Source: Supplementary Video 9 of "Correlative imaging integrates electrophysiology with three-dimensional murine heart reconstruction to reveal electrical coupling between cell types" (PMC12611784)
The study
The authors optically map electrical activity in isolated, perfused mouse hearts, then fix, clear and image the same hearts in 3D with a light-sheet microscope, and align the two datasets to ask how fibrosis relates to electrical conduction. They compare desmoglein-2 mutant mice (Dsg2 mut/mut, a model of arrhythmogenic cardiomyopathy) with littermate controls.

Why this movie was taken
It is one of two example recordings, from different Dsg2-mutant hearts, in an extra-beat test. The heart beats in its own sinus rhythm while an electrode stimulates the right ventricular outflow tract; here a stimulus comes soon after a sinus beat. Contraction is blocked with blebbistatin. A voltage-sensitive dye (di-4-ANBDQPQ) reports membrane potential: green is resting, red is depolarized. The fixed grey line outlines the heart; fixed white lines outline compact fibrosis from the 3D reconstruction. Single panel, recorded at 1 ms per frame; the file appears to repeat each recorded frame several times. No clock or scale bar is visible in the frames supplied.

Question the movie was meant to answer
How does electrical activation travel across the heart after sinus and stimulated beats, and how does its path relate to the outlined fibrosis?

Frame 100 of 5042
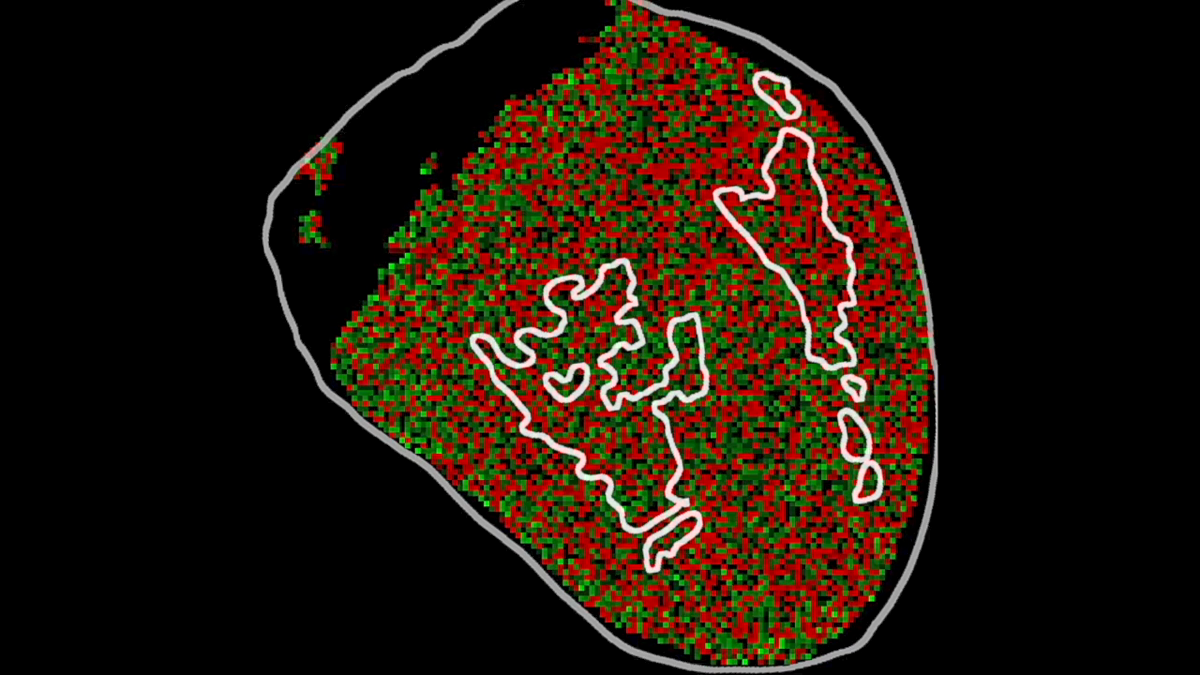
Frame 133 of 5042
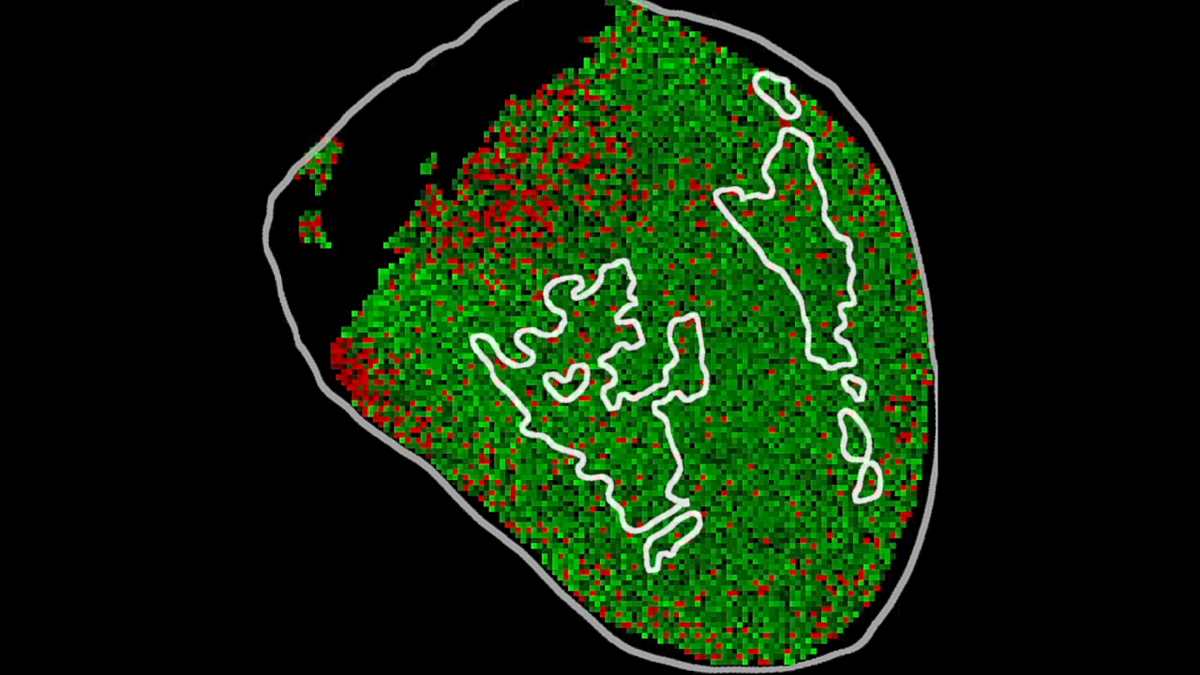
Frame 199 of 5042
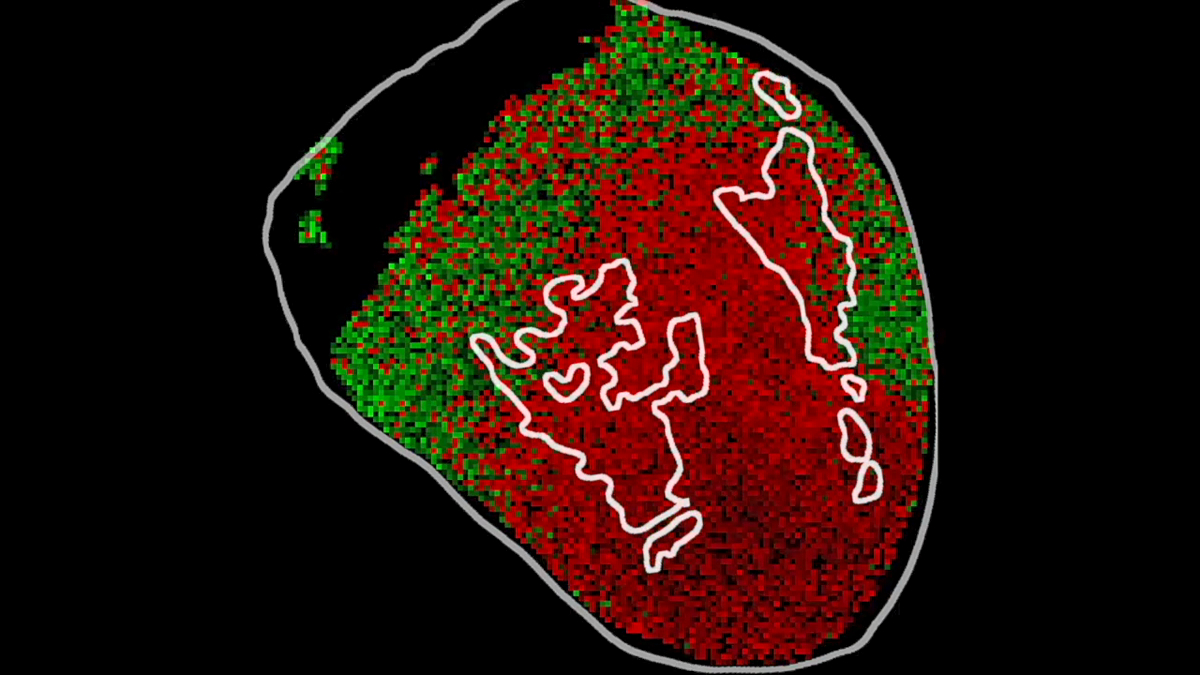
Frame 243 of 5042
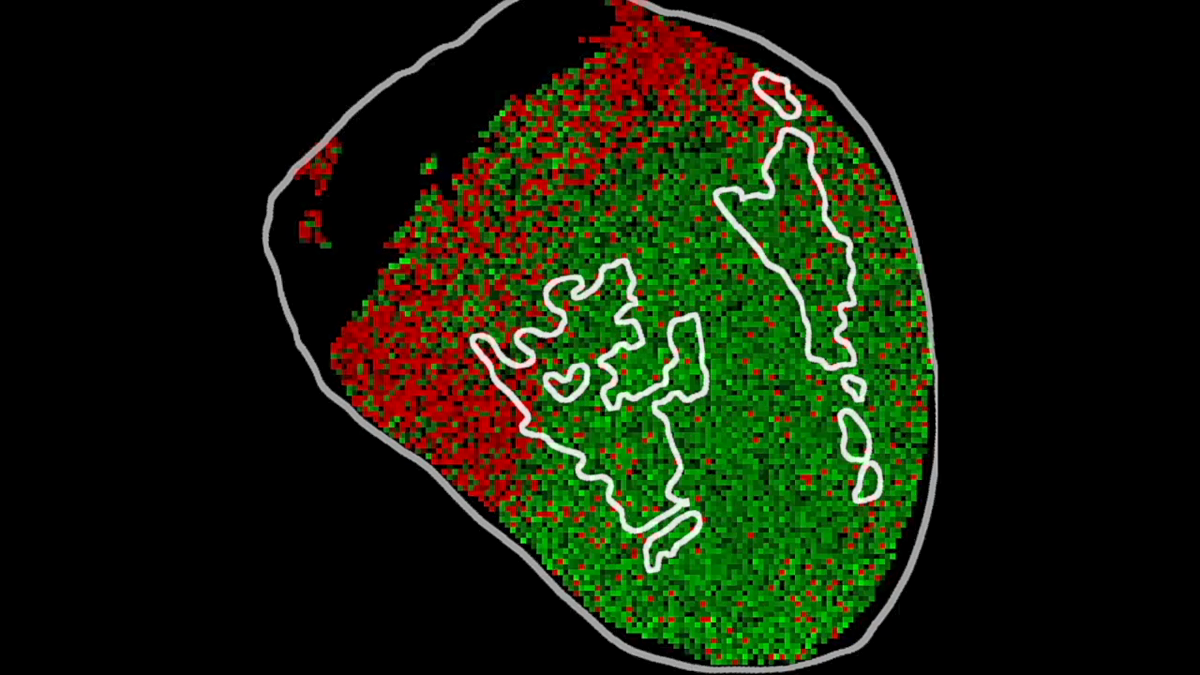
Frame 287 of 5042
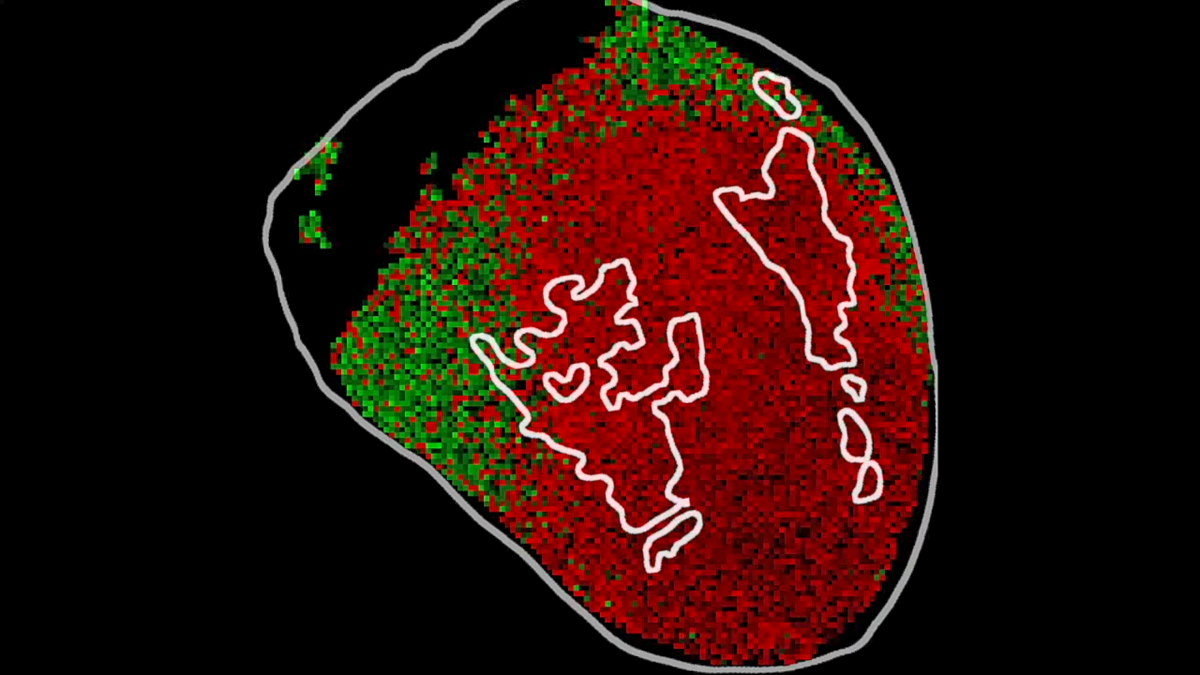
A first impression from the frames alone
One-way block lies at a border without outlined compact scar, and the first re-entrant turn closes back through that border. Seen: the early basal activation (133-144) sits along the base and flank corner while adjoining mid-ventricle stays near rest. By 199 the centre, apex and lateral muscle are depolarized while base and flank are recovering. By 243 base and flank are depolarized again while the centre recovers. The notes follow a continuous front through this interval. Known: one-way block with slow conduction on a second limb permits re-entry. Inference: the decisive block may come from residual refractoriness, diffuse fibrosis or poor intercalated-disc coupling rather than compact scar. The study's compact-fibrosis outlines would not show that substrate.

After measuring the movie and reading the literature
Premature beat blocks one way, then returns
In one mutant mouse heart, one very early extra beat did not pass directly from the base into the middle of the ventricle, crept around the side, and came back through the same border to start a repeating rhythm; part of that border lies away from the outlined dense scar, but no more than chance could give.

What counts against the finding comes first. Its claim that the border is free of compact scar is weak: in this one heart 7% of the block arc lies inside scar outlines against 20% of tissue, but random shifts give P=0.16-0.49 across thresholds, and in the one other heart 23-34% of the arc is in scar. The mechanism cannot be tested here: there is no refractory map, second coupling interval or labelled map of non-compact fibrosis for this heart.

The event itself is real, seen for 1 early stimulus in 1 heart. Sinus activation crosses the surface within about one sampled step. The stimulated beat comes about 71 file frames later, roughly 35 ms if Video 9 is stretched like Video 8. Base and flank fire at 136-145, the front creeps along the flank side of the central fibrosis, and scar centre, apex and upper mid-ventricle fire at 181, 190 and 199. The front then comes back to base (217) and flank (226). Along the arc the ventricle side fires first on return at 219 of 259 scorable points. A second stimulus is unlikely: the front is continuous and stimuli are spaced at 1.7 sinus intervals.

Slow-out, fast-back order holds in the first 3 cycles for all 12 region placements. Cycle 4 is mostly equal, and later cycles reverse, mid-ventricle following the base by 9-27 frames in most. So the order across this border is not fixed. That fits functional rather than permanent block, though a changed or hidden route is also possible; a second front appears at the right edge at frame 190.

The first reader's 'near rest' is wrong: tissue past the arc was about half-depolarized on the display scale, while a conducting flank point had fallen to 0.31. This suggests residual refractoriness. Against it, the pre-stimulus difference across the arc is about 0.02, and the authors argue against regional refractoriness.

In Video 8 a similar loop is visible by eye and absent after a 112 ms stimulus, but its return direction along the arc is undecided by measurement (51 versus 51).

The paper already reports the phenomenon: early stimuli fail near fibrosis and start re-entry, Fig. 5a draws entry and return in the Video 8 heart, and functional block is the stated mechanism. Canine infarct work describes premature one-way block lines that the wave breaks back through. What remains is a caution from one heart that 'near compact fibrosis' need not mean at its outline.

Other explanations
1. Second stimulus or sinus capture at 243: about 0.03. Against: continuous returning front; stimuli spaced at 1.7 sinus intervals.

2. Compact scar blocks: about 0.25. For: the paper says conduction fails near compact fibrosis; lower arc is close to it; overlap with scar is not below chance at any threshold (P=0.16-0.49); in Video 8 the arc overlaps scar. Against: upper arc about 1.5 mm away from the projected outline. Deep scar cannot be judged.

3. Non-compact fibrosis at the border: possible, untested here. For: the Fig. 5 heart and the Fig. 7 DSG2 heart have it around scar and at the base. Against: no map labelled for this heart.

4. Very slow or decremental conduction rather than true block: about 0.25. Base signals are small and sampling is about 4.5 ms.

5. Hidden path (septum, posterior wall, Purkinje): about 0.3 as contributor. At frame 190 a second front appears along apex and right edge. The later reversal of order would also fit a changed or hidden route.

6. Display or repeated-frame artefact: about 0.03; the sinus beat is a clean control.

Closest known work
Nearest: PMC12611784 (source, opened). Same experiment, same loop drawn in another heart, functional block near fibrosis. Left as new: only a measured block arc in the Video 9 heart that lies partly about 1.5 mm from outlined compact scar (not significant), and the reversal of order across it after the first cycles.

PMC4533242 (opened at passages): 12 canine infarct experiments; a premature stimulus forms a one-way block line and the front breaks back through it; refractory periods may differ little. Differs: infarct, thickness-based source-sink mismatch, dog.

PMC5874259 (opened at passages): review; tissue activates throughout in sinus rhythm yet functional block forms at short coupling, without fixed obstacle; source-sink idea probably extends to fibrosis. Differs: mainly post-infarction.

PMC6990374 and PMC4886689: search abstracts only, not opened.

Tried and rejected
Against my reading: random-shift test of arc versus scar not significant at any of 4 thresholds in Video 9 (P=0.16-0.49) or any of 3 in Video 8 (0.42-0.64; the fourth gave too short a line). Video 8 return direction along the arc is undecided (51 versus 51). The slow-out, fast-back order holds for the first 3 cycles only and later reverses, so my earlier wording that the same loop simply repeats is withdrawn. Pre-stimulus recovery differs by only about 0.02 across the arc.

Technical: first Video 8 scar mask missed most right-hand scar, replaced; first activation map noisy at the base. Cannot be run: refractory maps, several coupling intervals in this heart, depth and non-compact fibrosis at the arc, control-heart movie. Six literature searches found no block-line-to-scar distance in Dsg2 mice; absence within my searches only.

